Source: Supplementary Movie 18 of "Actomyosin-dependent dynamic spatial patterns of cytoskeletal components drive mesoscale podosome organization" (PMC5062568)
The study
The authors film fluorescent podosome proteins in human monocyte-derived dendritic cells on glass and map their movement with time-window image correlation (twSTICS). Podosomes are adhesive structures with an F-actin core surrounded by integrins and adaptors such as talin.

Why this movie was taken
To test the role of actin polymerization by adding its inhibitor cytochalasin D (2.5 µg/ml) during filming. One cell co-expresses LifeAct-RFP (F-actin, top row) and talin-GFP (bottom row). Right: confocal images in grey, as a 10-frame moving average. Left: vector maps over the immobile-filtered images; arrows give flow direction, and size and colour give magnitude (blue 0.00 to red 0.30 µm/min; white is not explained). Confocal frames 15 s apart; printed clock 0 to 45 min; scale bar 10 µm. A "CytochalasinD" label is present in the last frame, partly under the scale bar. The caption says drug was added after 50 of 100 frames, but the file has 182 frames, so the exact time of addition is unsure.

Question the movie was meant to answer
Does cytochalasin D affect the flow of actin and talin in the podosome cluster, and if so, how?

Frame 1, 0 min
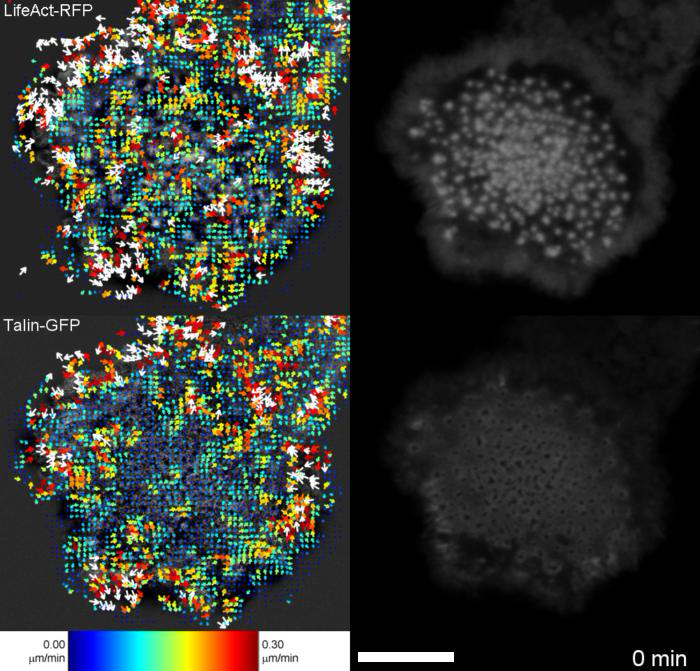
This dendritic cell grips the glass with a podosome cluster about 20 µm across. Each podosome has an F-actin core, marked by LifeAct, surrounded by talin, which links integrins to actin. The talin appears as a nearly continuous meshwork with a dark hole at each core. In other work, branched actin polymerization continually rebuilds the cores, which push on the substrate, while actomyosin cables link each core to its ring and neighbours. Material can therefore move even when podosomes stay put. Cytochalasin D caps filament barbed ends, so adding it tests whether that movement needs new actin assembly.

The cluster is now intact and active, and nothing suggests the drug has acted. Cores pack densely in the middle and are more widely spaced toward the rim, where some talin rings stand out singly. Short talin streaks near the cell edge are probably focal-adhesion-like contacts. An actin-rich border surrounds the cluster, across an actin-poor zone.

Both proteins flow in small patches with differing directions, rather than as one cell-wide stream. Actin moves at mixed speeds within the cluster, while talin is slower at its centre. The fastest flow of both is mostly at the cell margin, probably reflecting protrusion and retraction. The cluster's flow is the baseline to compare after the drug.

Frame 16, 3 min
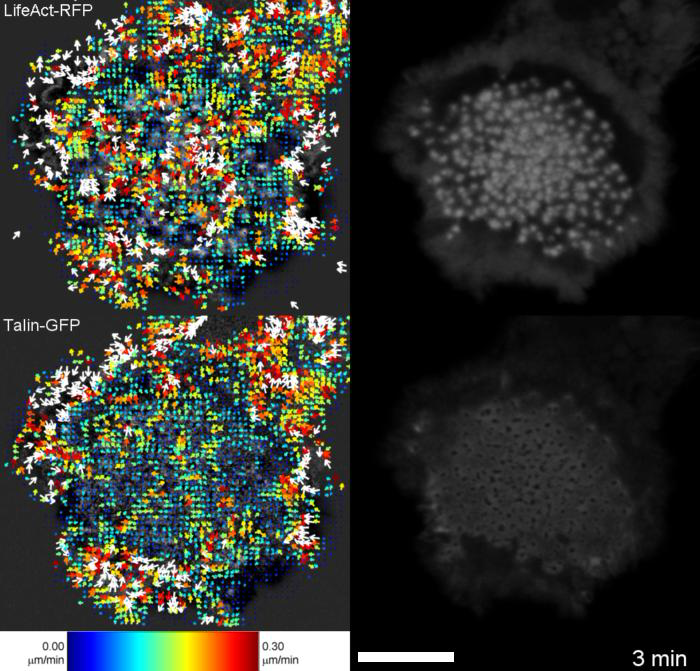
The podosome cluster is remodelling while staying adherent, and F-actin within it now moves faster. High-magnitude actin patches, earlier mostly at the cell margin, have become common among the cores. This builds up in the second half of the interval and persists, though the directions remain mixed. Talin changes less: its fastest flow stays at the periphery and the cluster centre stays comparatively slow. Actin can probably turn over or shift around the cores while the integrin-bound layer holds its place.

On one flank the cluster's rim has drawn in slightly, widening the actin-poor zone between the cores and the cortical border. On the opposite side, a more uniform actin sheet lies outside the talin meshwork, and the cell edge there has become more notched, consistent with active lamellar remodelling.

Cores remain bright and talin still surrounds them, so there is no sign of actin assembly being blocked. Spontaneous rearrangement is the likelier explanation, and it shows that the baseline itself fluctuates.

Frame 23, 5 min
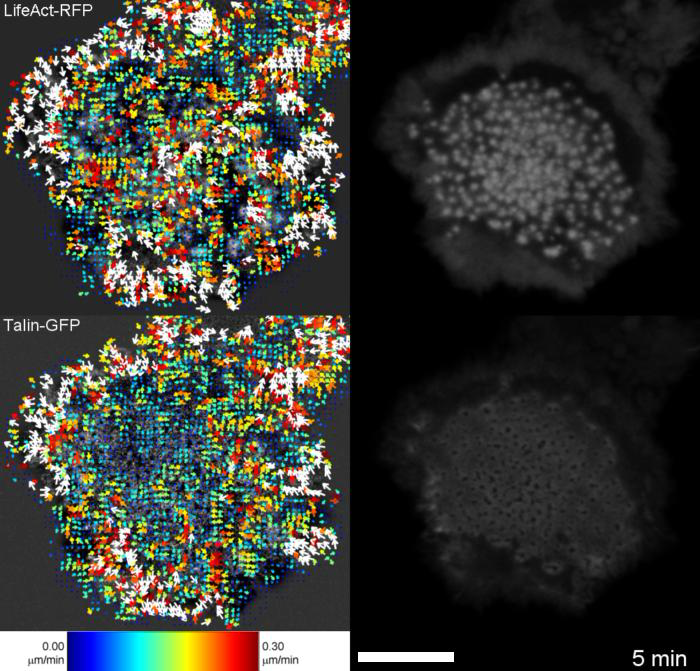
The podosome cluster is still anchored and rearranging, and talin flow inside it has now picked up on one side. From about 4 min, a faster talin patch appears beside the cluster centre, and moderate-to-fast flow then spreads through that half while the opposite half stays slow. The adhesive layer is therefore not uniformly still, as the last note suggested. Probably local tension in the actomyosin links, or small shifts of neighbouring podosomes, drags the talin around them.

Fast actin patches among the cores keep changing place and thin out somewhat by 5 min, so core-region actin seems to move in short, local episodes. Fast actin flow meanwhile gathers in the lamella beside the talin meshwork, where the notched edge fills out into a smoother outline, consistent with renewed protrusion there. Across the cell, the actin-poor zone widens slightly further.

Bright cores and intact talin rings still give no sign of cytochalasin D acting. Talin looks a little dimmer, which could be bleaching.

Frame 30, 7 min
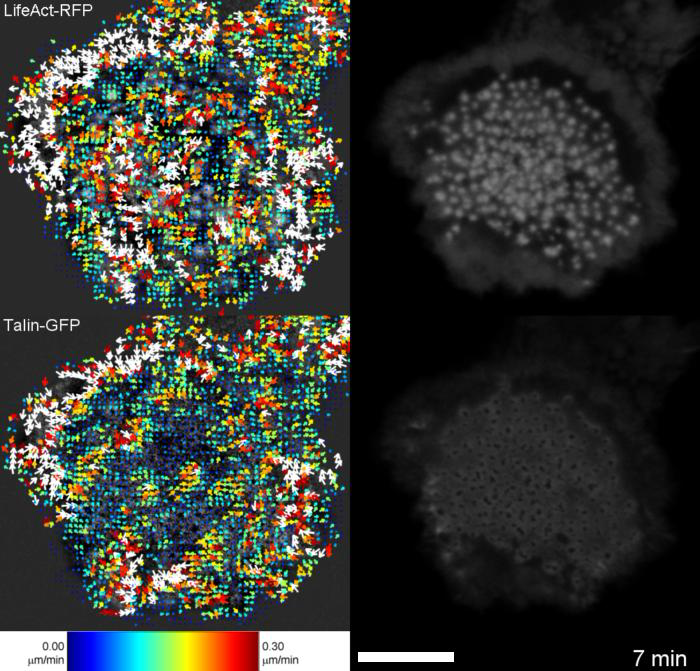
The podosome cluster keeps redistributing its flow without coming apart. Talin's one-sided activity does not last: by 7 min that half has mostly slowed, leaving moderate-to-fast patches scattered around a slow centre. The adhesive layer therefore seems to move in local bursts lasting a minute or two, probably as tension shifts between linked podosomes, rather than entering a lasting mobile state.

Actin remains livelier. Fast patches persist among the cores, with more on the flank where talin had been slower, so the two proteins' bursts need not coincide. In the lamella beside the talin meshwork, fast flow fades from the outer edge, suggesting that the protrusive episode there was brief. Both proteins now flow fast along a more continuous stretch of margin across the cluster, where the edge is probably remodelling.

Cores in the crowded middle look slightly easier to tell apart, perhaps from modest loosening or a small focus change. They stay bright and ringed by talin, so there is still no sign of cytochalasin D acting.

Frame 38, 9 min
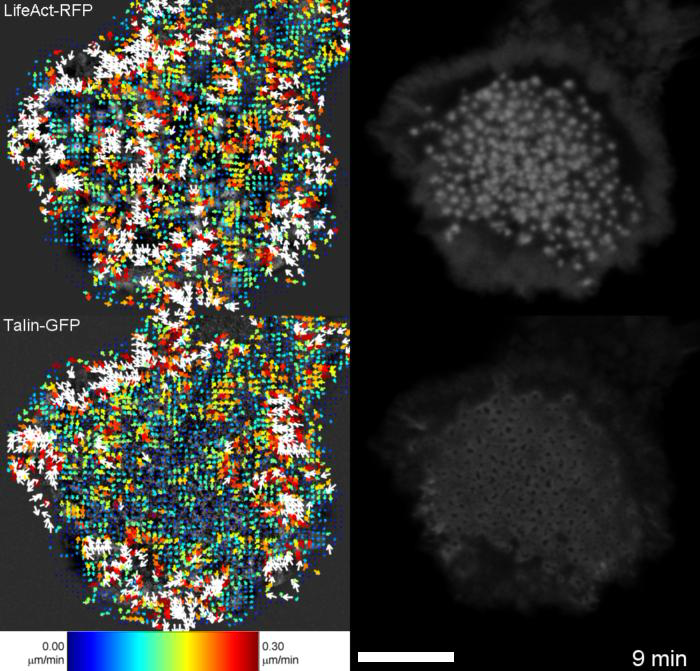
The dendritic cell is in another active spell, and this time actin and talin speed up together in the lamella beside the talin meshwork. The lamellar flow that had faded returns from about 8 min and reaches the outer edge in both proteins by 9 min, so edge remodelling there seems to recur in pulses. Its outline changes little, so protrusion and retraction may roughly balance.

Within the podosome cluster, fast actin patches spread and merge around 8 min, then become more separated. Talin at the cluster centre stays mostly slow, while its fast flow strengthens along the flank by the actin-poor zone. The adhesive layer is probably more mobile where podosomes have fewer neighbours to hold them.

On the opposite flank, the cell edge draws out to a blunt point, and a talin streak behind it lengthens, consistent with a focal-adhesion-like contact stabilising the extension. Cores remain bright and ringed by talin, with no sign of cytochalasin D acting.

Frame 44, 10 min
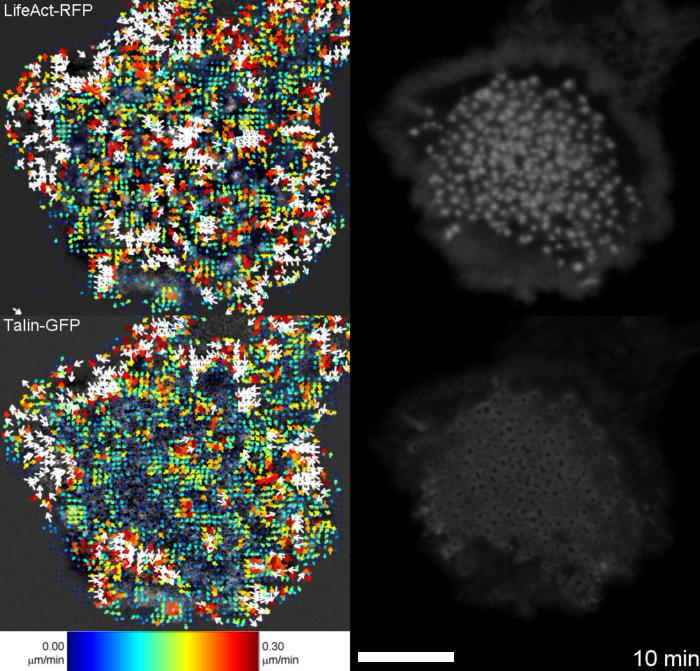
The lamella's pulse of edge remodelling is ending, again in both proteins together: fast flow at its outermost margin gives way to mostly slow or moderate flow by about 10 min. This supports the idea of brief, recurring episodes. The outline again changes little, so the edge probably exchanges actin without advancing far. Talin flow stays fast just inside, near the border of the meshwork, so only the outer part has quietened.

Among the podosomes, fast actin patches continue to appear and disperse, with new ones near the middle of the cluster by 10 min. Talin there remains largely slow, apart from small moderate-to-fast spots, so actin bursts still do not necessarily carry the adhesive layer with them. Talin's fast patches beside the actin-poor zone also shift position, as expected if local tension is being redistributed.

Outlying podosomes show distinct talin rings, and the cores remain bright, giving no sign yet of cytochalasin D acting.

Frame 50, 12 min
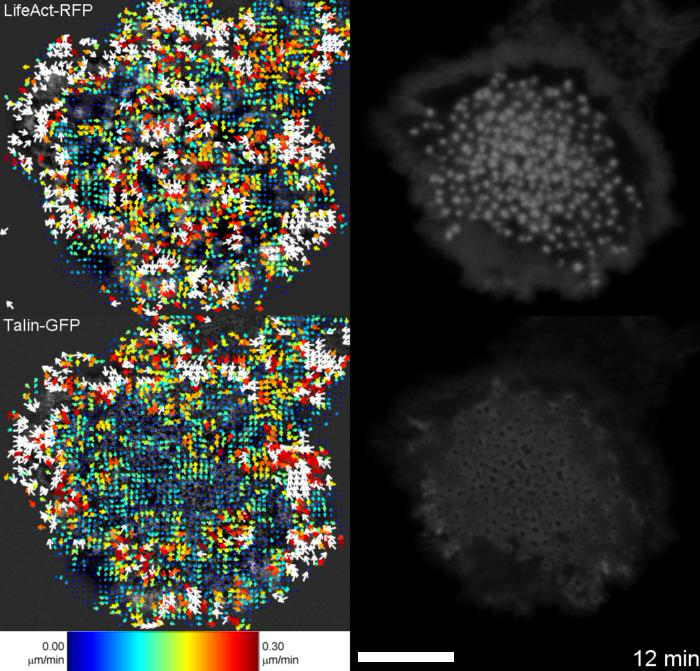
The dendritic cell's strongest shared activity has shifted to the flank by the actin-poor zone, where actin and talin now flow fast in matching places. Two patches build from about 11 min and become compact near the cortical border by 12 min. This shared movement probably reflects cortical remodelling or tension that carries both proteins together.

Talin within the podosome cluster has become more uniformly slow, losing most of its small fast spots, and its fast flow at the meshwork border by the lamella has weakened. Actin among the cores does not quieten to match: its large central fast patch breaks up, but smaller ones persist. Core actin can therefore keep moving while the adhesive layer is comparatively still. At the lamella's outer edge, fast flow returns in both proteins by 12 min, another brief pulse.

Cores keep their brightness and talin rings, so cytochalasin D has no clear effect yet, although time-averaging could delay the first visible change.

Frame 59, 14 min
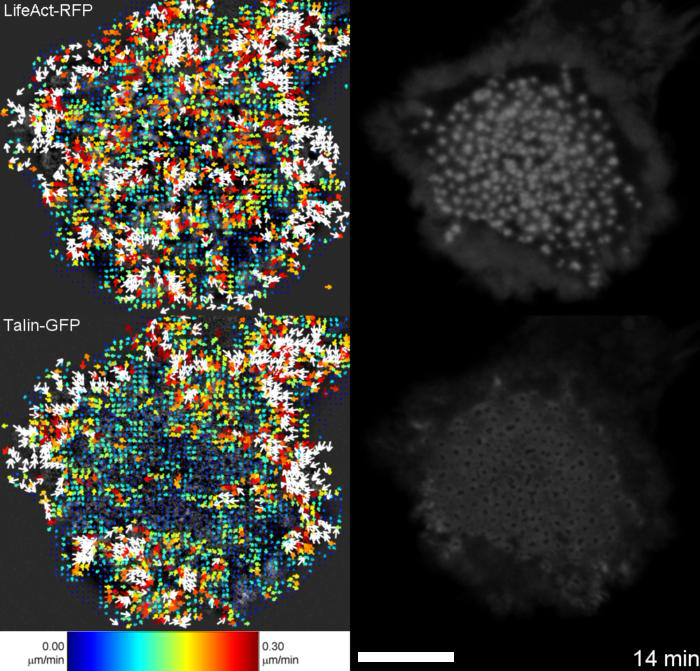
The dendritic cell reaches its liveliest state so far, while the podosome cluster stays assembled. Fast flow of both proteins at the cell margin climbs to its highest level yet near 14 min. On the flank by the actin-poor zone it lengthens into a nearly continuous band along the cortex, and the lamella pulses at about the same time, again in actin and talin together. This suggests that cortical remodelling is spreading around the cell and carrying both proteins with it.

Actin among the cores quietens patchily around 13 min, but fast patches return and persist to 14 min, as in earlier bursts. The crowded middle has loosened slightly: its cores are easier to tell apart and look more evenly spaced, probably because neighbouring podosomes have shifted, though focus could contribute. Talin there remains mostly slow, and its meshwork still surrounds the cores.

Adding the drug after 50 frames would place it near 12.5 min, in this interval. No drug label appears, however, and the cores keep their number and their dark talin holes while flow rises, so this is best read as continuing baseline activity.

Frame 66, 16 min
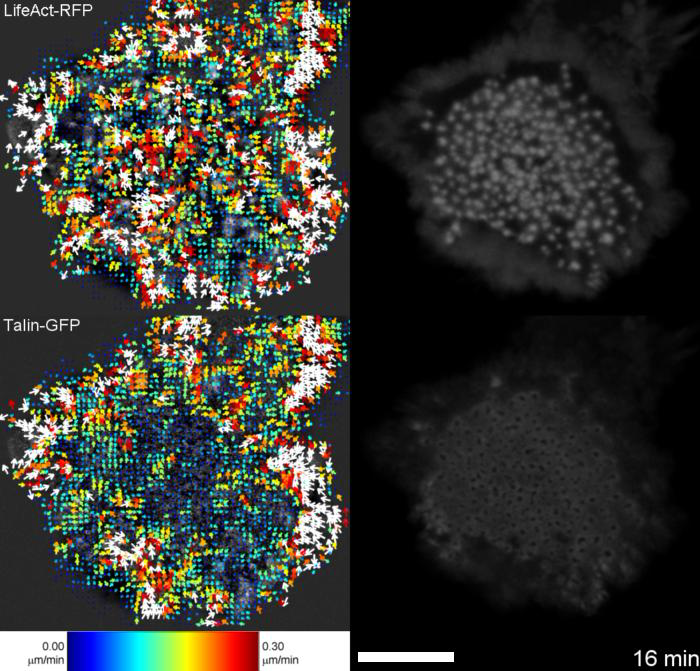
The podosome cluster still builds and moves actin, while its adhesive layer grows stiller at the centre. Among the cores, large fast actin patches break into smaller ones around 15 min, but moderate-to-fast flow persists near the middle at 16 min. Talin there flickers briefly, then slows across a wider central area. This sharpens the contrast seen before: actin in and around the cores probably moves through assembly and local contraction while talin stays held by integrins bound to the glass.

On the flank by the actin-poor zone, the nearly continuous band of fast cortical flow separates into two blocks, with a slower gap between them. Actin and talin keep the same pattern, so the cortex there probably still carries both together. Talin's fast patches in the lamella become fewer, as another local episode subsides.

Cores stay bright and ringed by talin. If cytochalasin D went in at about 12.5 min, it has produced no clear effect; a later addition is also possible.

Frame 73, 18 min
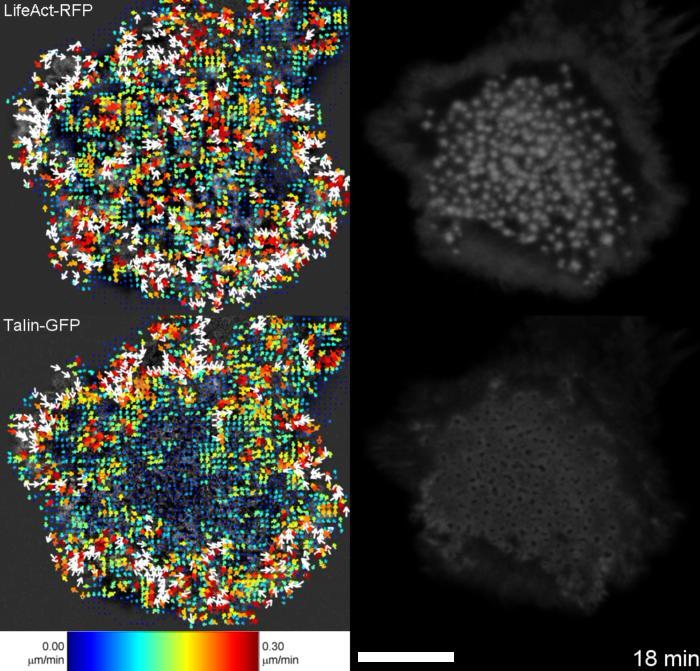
The dendritic cell has moved its fastest shared flow from the cortex beside the actin-poor zone to the lamella. The two cortical blocks shrink and break up in both proteins from about 17 min. Fast patches meanwhile spread along the lamellar margin, and by 18 min actin forms an almost continuous fast band over part of it, with talin patchier there. The lamellar outline has become smoother and the actin sheet more even, so the edge is probably being rebuilt, another of its pulses.

Among the podosomes, a large fast actin patch peaks soon after 16 min and then splits into smaller, scattered ones. Actin flow is therefore more fragmented but not stopped, within the fluctuations seen earlier. Central talin remains slow, while talin toward the rim keeps moving moderately.

Bright cores and an intact talin meshwork argue that actin assembly still sustains the podosomes, with no clear effect of cytochalasin D.

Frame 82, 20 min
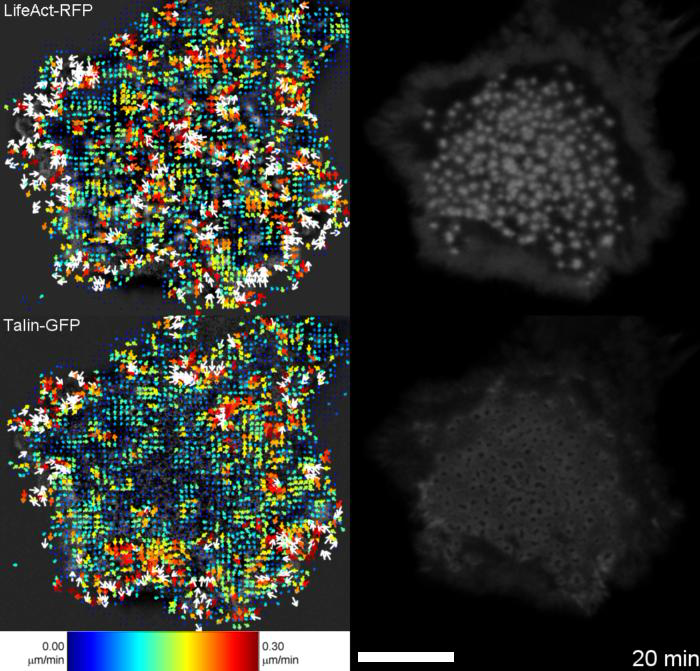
The lamella is ending its protrusive pulse and now appears to be drawing in. Its almost continuous band of fast actin flow breaks into separate patches from soon after 18 min. By 20 min its outer edge lies slightly closer to the podosomes and the actin sheet is narrower, so retraction probably outpaces new assembly there. Talin streaks at one end of the lamella stand out more clearly, perhaps because focal-adhesion-like contacts hold that part of the edge under tension.

Across the cell, fast cortical patches of both proteins thin out. Within the podosome cluster, talin stays slow at the centre, with moderate-to-fast flow in patches toward its sides, while fast actin patches still come and go among the cores.

Cores remain bright and ringed by talin. Less actin assembly at the edge could look like this, but so could another spontaneous lull, so it is not yet evidence of cytochalasin D. If addition falls halfway through this file, it would come near 22.5 min.

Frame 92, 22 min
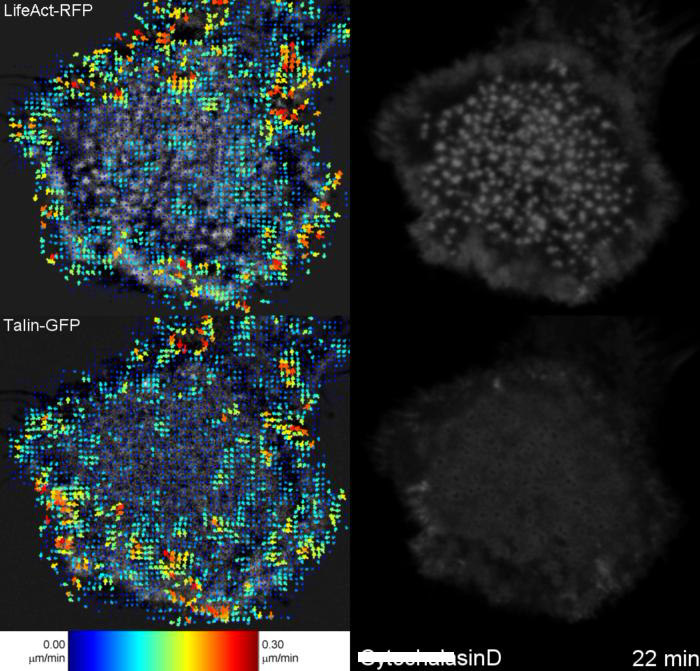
The podosome cluster loses nearly all its fast actin flow once cytochalasin D is marked as present, although its cores survive. Just before, fast actin patches were still common among the cores, and the lamella was pulsing and had crept outward again, so the retraction at 20 min was probably spontaneous. The cell was not at its peak, however: marginal talin flow had already fallen to about half its 14 min level.

Flow among the cores then becomes slow or negligible, with moderate-to-fast patches left mainly at the margin. Central talin, already mostly slow, changes least, while talin farther out loses most of its fast flow. Capping barbed ends probably starves the cores of new filaments and removes much of the force that moved actin and pulled on talin.

Cluster actin and talin both dim by nearly a fifth, while the margin does not, so bleaching alone does not explain it; filament and ring loss, or refocusing, could. Talin's dark holes are shallower and partly filled, so the rings are already changing. Lamellar actin is ragged, and cores now partly occupy the gap beside it.

The jump takes one frame despite 10-frame averaging, and the cores rearrange as much as in over 15 min of earlier filming. Two recordings were therefore probably joined, with an unknown pause, so the drug's onset speed cannot be read here.

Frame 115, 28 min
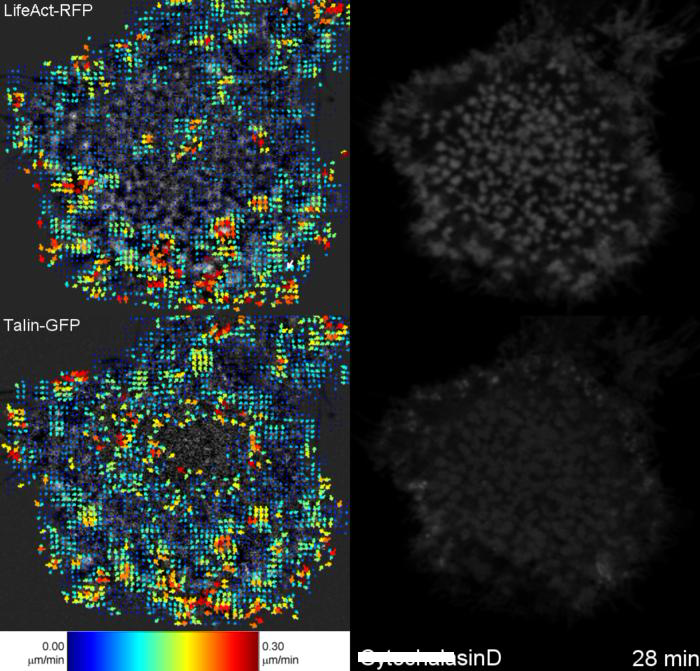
Cytochalasin D is reorganising the whole adhesion, and talin changes most: it stops outlining the cores and now coincides with them. Over a few minutes the dark holes close, and by 28 min the fine meshwork has become separate blobs that match the actin cores. Talin between the podosomes falls by about a third, while talin on the cores barely dims, which bleaching would not do. The rings are probably collapsing inward or losing their outer talin as actin links to neighbours fail. Small talin spots also multiply along the cell margin by about half, perhaps as adhesions gather at the edge.

The cluster's actin dims by more than a quarter in these minutes, again faster than earlier bleaching. Many cores become elongated or run together. In the lamella, fast flow of both proteins gathers from about 23 to 26 min while the actin sheet breaks into clumps and the margin becomes spiky. With barbed ends capped, the network probably cannot be replenished, and remaining contraction pulls it into aggregates, leaving retraction-fibre-like strands.

Actin flow among the cores rises across part of the cluster near 27 min, then falls back to scattered patches, so the earlier loss was not a lasting stop. This surge is perhaps passive shifting as links give way. Talin vectors vanish from a patch at the cluster centre, where the analysis probably fails, so this does not show immobility.

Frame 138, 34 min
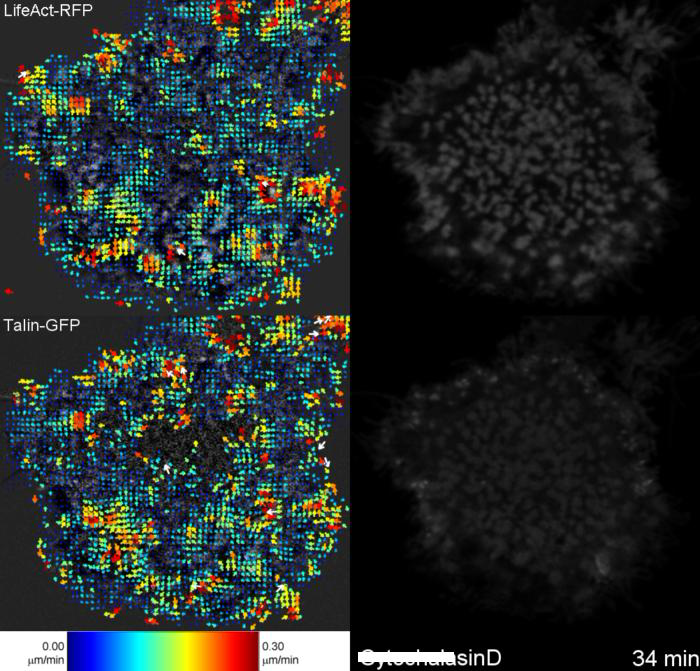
Cytochalasin D is coarsening the cell's actin rather than simply freezing it. Many podosome cores become longer, thicker or joined to a neighbour, with wider dark gaps between them. Lamellar actin gathers into separate clumps, and little continuous sheet remains. Without barbed-end growth, existing filaments are probably pulled together by remaining myosin tension, though weakened links could also let neighbouring cores slide together.

Talin goes on following the cores: its blobs lengthen and join in the same places, and it keeps fading between them while holding its level on them. Adhesion protein and core filaments therefore seem to coarsen as one unit, no longer as a core within a ring.

Until about 30 min, actin among most cores stays slow, while fast flow of both proteins lines up along the border with the lamella. At 31 to 32 min, faster flow spreads widely through the cluster before easing to scattered patches. This second, larger surge supports movement through structural rearrangement rather than assembly. Actin and talin often share fast patches, as expected if shifting aggregates carry both; talin flow at the very centre remains unreadable. The cell outline changes little, so some adhesion evidently remains.

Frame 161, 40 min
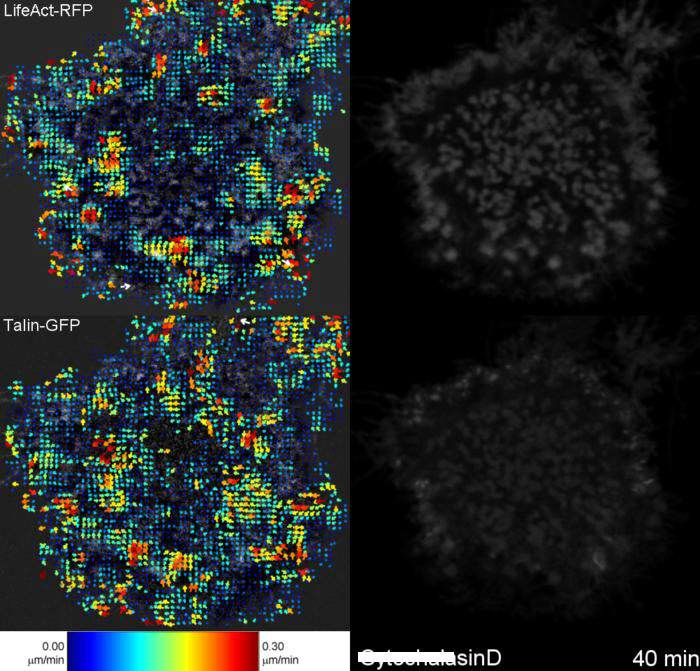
The podosome cluster is contracting into itself while its connection to the lamella thins. Its outer cores creep inward at only about 0.02 to 0.03 µm/min, gathering into tighter groups and short chains, and the actin-poor zone between them and the cortical border widens on both flanks. In the lamella, clumps become fewer, rounder and more isolated. With barbed-end growth blocked, residual myosin tension probably draws existing filaments into these aggregates faster than they can be replaced, though loss of weaker cores, which also become fewer, helps to widen the gaps.

Around 36 to 37 min both proteins make their largest surge of flow since the drug was marked, mostly on the lamellar side and partly in matching patches, supporting the idea that aggregates move with their adhesive material. It then disperses, and by 40 min actin among the central cores is mostly slow.

Talin keeps moderate-to-fast patches, exceeding actin in places. Many lie where actin also moves, so they are not all noise, although the faint signal may inflate some. Talin still overlies the joined cores, and its numerous small spots along the margin persist, where adhesions probably still hold the outline.

